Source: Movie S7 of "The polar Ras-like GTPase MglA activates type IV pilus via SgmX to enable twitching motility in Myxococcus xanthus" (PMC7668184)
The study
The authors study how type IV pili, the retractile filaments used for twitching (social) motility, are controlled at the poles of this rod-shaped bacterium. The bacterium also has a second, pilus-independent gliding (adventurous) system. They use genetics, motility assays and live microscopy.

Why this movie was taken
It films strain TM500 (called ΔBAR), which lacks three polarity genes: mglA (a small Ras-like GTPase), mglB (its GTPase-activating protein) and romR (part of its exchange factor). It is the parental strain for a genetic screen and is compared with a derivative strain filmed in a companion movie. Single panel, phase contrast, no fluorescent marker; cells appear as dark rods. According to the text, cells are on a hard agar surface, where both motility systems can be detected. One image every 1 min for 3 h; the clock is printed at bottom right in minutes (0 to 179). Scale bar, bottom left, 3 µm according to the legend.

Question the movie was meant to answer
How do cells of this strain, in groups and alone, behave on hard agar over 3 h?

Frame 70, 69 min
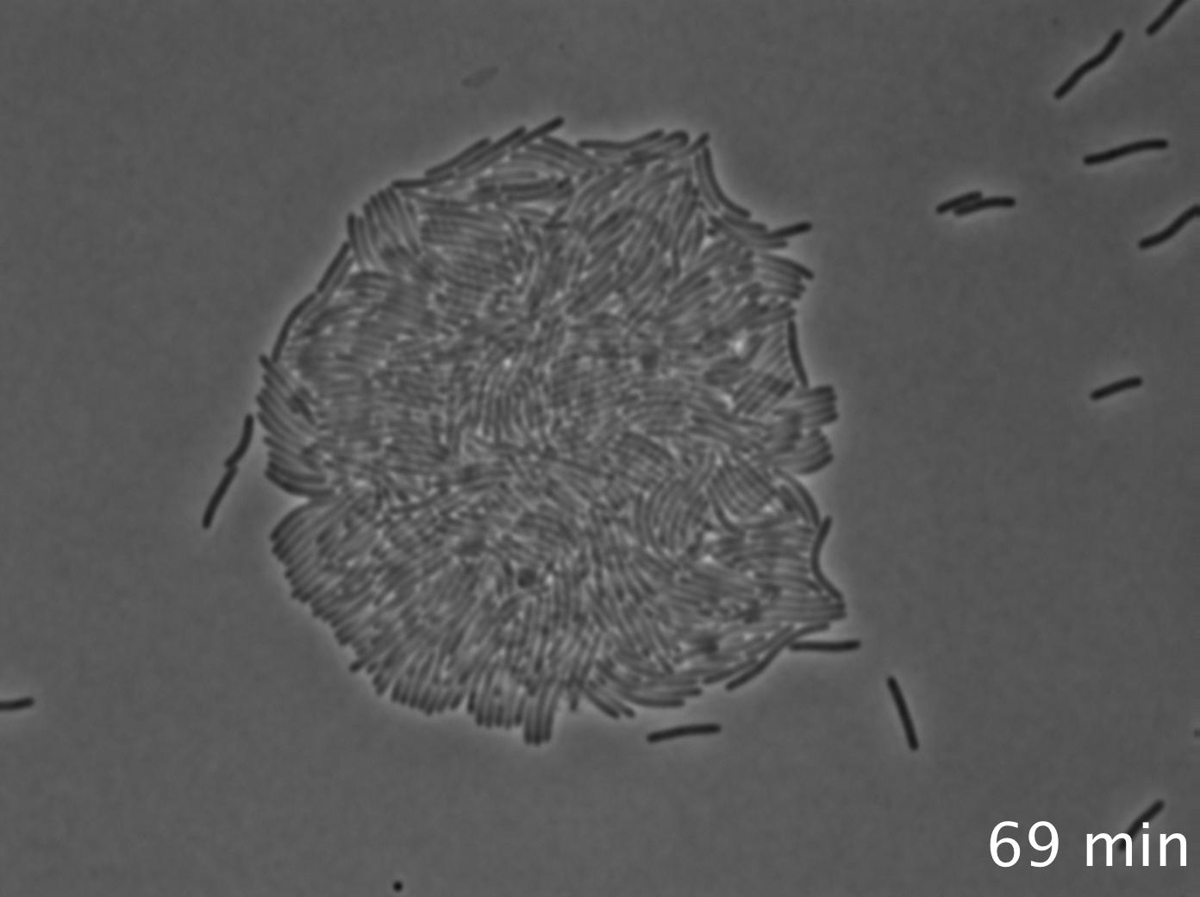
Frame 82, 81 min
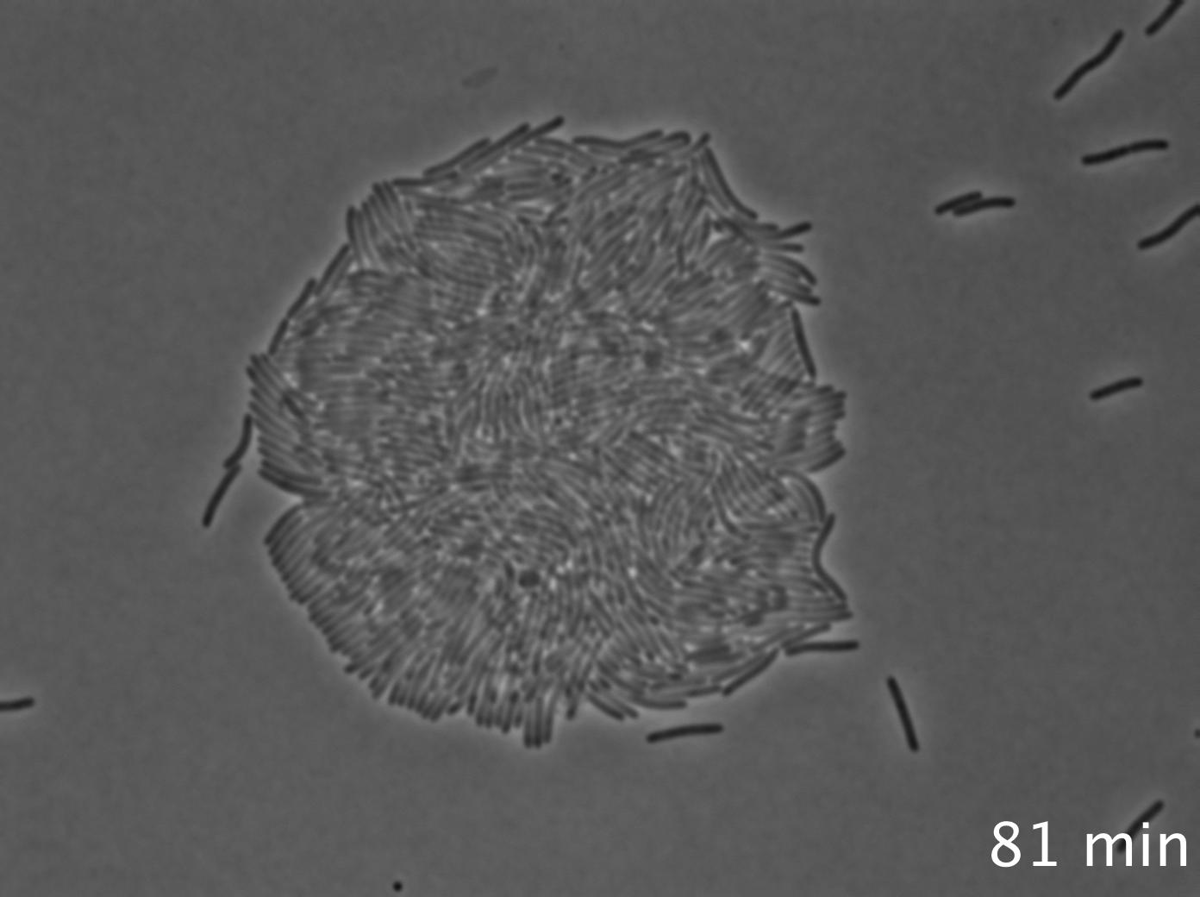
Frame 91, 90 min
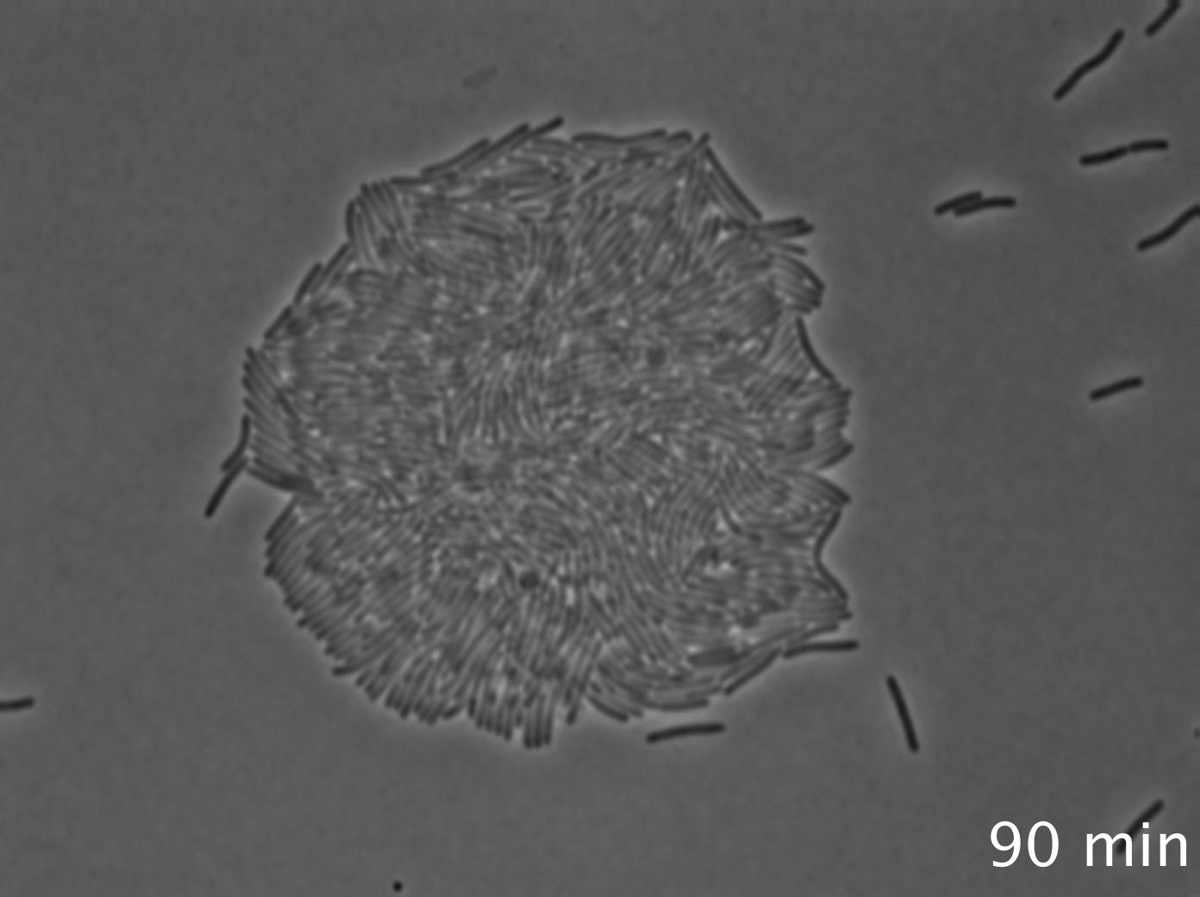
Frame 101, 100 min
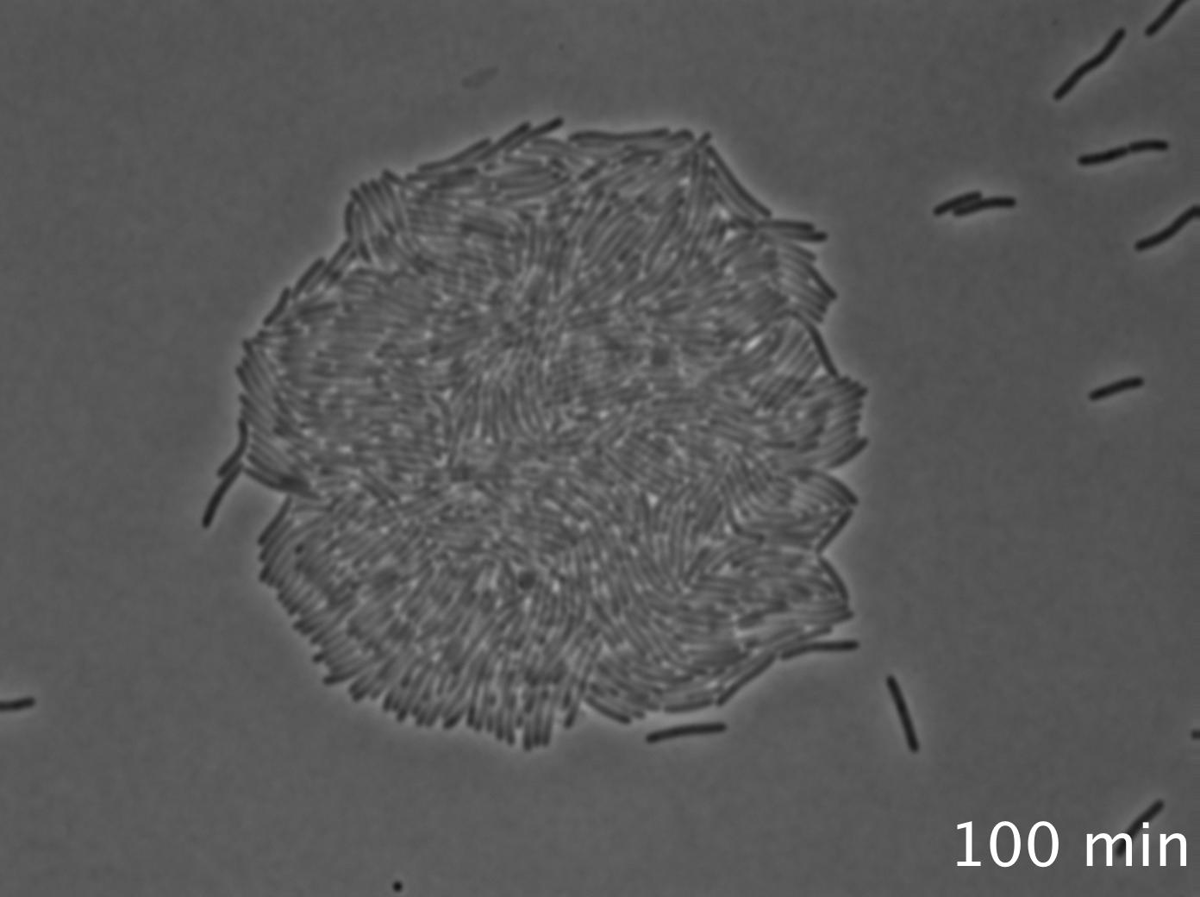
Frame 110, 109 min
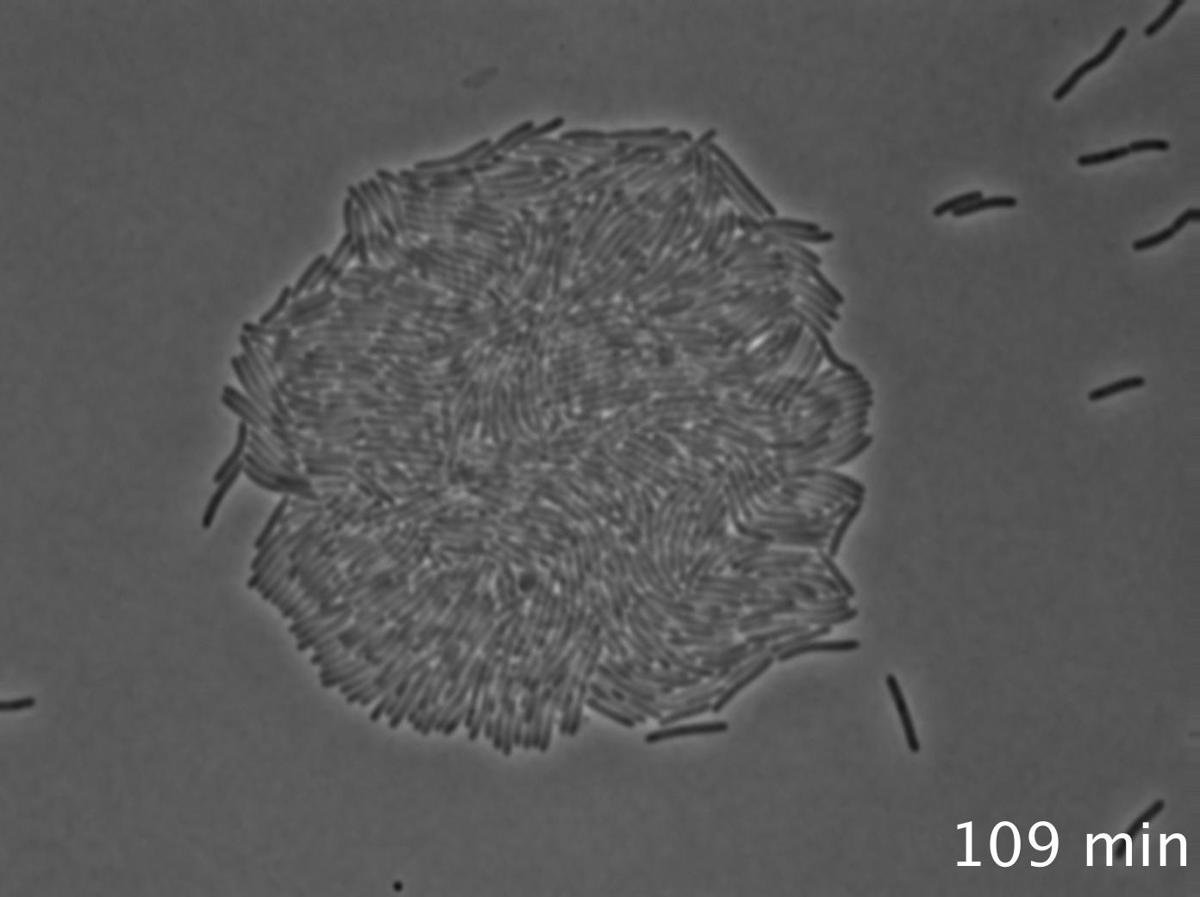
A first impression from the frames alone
A newly separated daughter slides toward its sister and back repeatedly. Seen (notes): between 82 and about 100 min the outer daughter moves lengthwise by up to 0.75 µm, returns within one minute, moves in again and is released, with no net travel. Outward growth pressure should not draw a cell inward. Inference: pull and release by residual pili attached to a sister or its polysaccharide, or elastic stick-slip at a sticky junction. Established: some cells lacking MglA still carry pili but do not travel. Contact-dependent, unproductive pulling would be a useful phenotype in a parent strain used for a motility screen.

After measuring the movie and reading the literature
One "non-motile" bacterium slides and springs back
In a Myxococcus xanthus mutant described as showing no motility, one cell sat still for over 80 minutes, then slid lengthwise by up to 0.8 µm and sprang back to its starting place at least twice while a growing cell group closed in on it; what pulled it is not known.

What is missing comes first: no pilA, pilT or polysaccharide mutant of this strain was filmed, and one frame per minute cannot resolve pilus retraction. The cause of this motion is therefore untested.

The motion is real, in one cell. The loner on the left of the group is a dividing pair whose halves slip side by side. Its outer pole stayed within 0.1 µm for 80 min (noise 0.013 µm). It then crept inward to -0.40 µm by frame 85, was back one frame later, went in to -0.79 µm (88-89), returned to 0.00 at frame 92, and made smaller swings until about frame 105. In the first cycle both ends moved together at constant length. A distant cell stepped at most 0.015 µm meanwhile. In a search of frames 56-130 it was the strongest step-and-return.

The first reader tied the motion to the sister. A second neighbour was also arriving: the edge of the growing group, about 0.8-0.9 µm away at onset and touching by frame 87. That is a coincidence in time in one cell. The gap measure did not open when the cell recoiled, and the sister moved too from about frame 90, so the anchor is unresolved.

Growth pressure would not be expected to draw a cell inward, and return to the same place suggests an elastic hold (inference). Residual pili are the leading idea: 31% of ΔmglA cells carried pili in PMC7519303. Against this, the displayed ΔBAR cells lack polar pilin clusters, and the ramps take minutes. A slipping capillary or polysaccharide bridge, or elastic slip at the crowded junction, fits nearly as well.

Specificity is weak. One of 7 tracked loners or pairs did this. The others gave no comparable series, but few met the group, and the nearest was tracked only before contact. A sister pair far from the group gave tip reversals up to 0.27 µm at frame 6, probably a segmentation error but unverified. Movie S6 showed no comparable case, with poor tracking.

The source paper says ΔBAR cells "did not show any motility", citing this movie. For sustained travel this stands. Fig. S2D has three stills and does not report the jerks. The nearest opened paper, PMC3000849, describes ΔmglBA cells oscillating in methylcellulose but still on agarose; PMC93688, perhaps closer, could not be opened. What is left as new is one example on hard agar of a pull beside neighbours with recoil to the same spot.

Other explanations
1. Capillary or polysaccharide bridge between daughter, sister and group that stretches and slips (about 30%). For: timing with the group's approach, slow ramps, bright wedge in the gap. Against: needs repeated breaks and re-formations. Untested. 
2. Elastic stick-slip at the sister/group junction driven by growth or bending (about 20%). For: sister shift at frames 90-93, group corner step at 84-85, later damping. Against: in the first cycle the sister's outer pole moved at most 0.02 µm and the direction is inward. 
3. Residual gliding motor (about 4%). Against: ΔmglBA cells showed no movement on 1.5% agarose in PMC3000849. 
4. Drift, focus or tracking artefact (under 1%): excluded by reference cell, noise and direct viewing.

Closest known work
PMC3000849, opened (passages), the nearest opened: ΔmglBA cells do not move on 1.5% agarose but oscillate in methylcellulose; an aglZ pilA double mutant control excluded Brownian motion. Same: unproductive back-and-forth without MglA. Differs: here on agar, in one cell beside neighbours, returning to the same spot. 
PMC7519303, opened (passages): 31% of ΔmglA cells have unipolar pili; no pulling on neighbours found in the passages read. 
PMC13584747, opened (passages): ΔpilU cells make rare, transient movements with negligible net displacement; other gene. 
PMC4014417, opened (passages): elastic cell-substrate attachment via gliding motors, which differs from this MglA-less strain. 
PMC93688 (Spormann & Kaiser 1999, "Gliding mutants of Myxococcus xanthus with high reversal frequencies and small displacements"): could not be opened, title only; possibly the closest precedent. 
PMC4263163: search abstract only, P. aeruginosa slingshot motion.

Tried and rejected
Drift and focus: rejected. 
Blank ROIs: several reference ROIs in checks were empty agar (found); their drift and control numbers are discarded, and most controls were redone in a check. The right-hand corner loner (about x 830, y 645) was never validly tracked. 
Measurements against my reading: the middle sister pair, far from the group, gave 6 reversals above 0.08 µm, largest 0.27 µm at frame 6; blob merging of two touching cells is likely but not verified, so dependence on the group is not established. The lower-right loner gave one 0.11 µm reversal at frame 22. The nearest control (the loner below the group) was tracked only to frame 104, before its contact at about 110-116, and seen afterwards only in stills, so it does not test contact. The gap at 82-83 rose from 0.84 to 0.91 µm as the first pull began, and did not change on recoil at 86. 
Other flow-search hits (clock digits, frame edges, group interior) were not followed individually. UR1 reversal at 136: no jerk in frames. Mid-cell template is blind along the axis. S6 pair tracking jumped between parallel cells and was discarded.

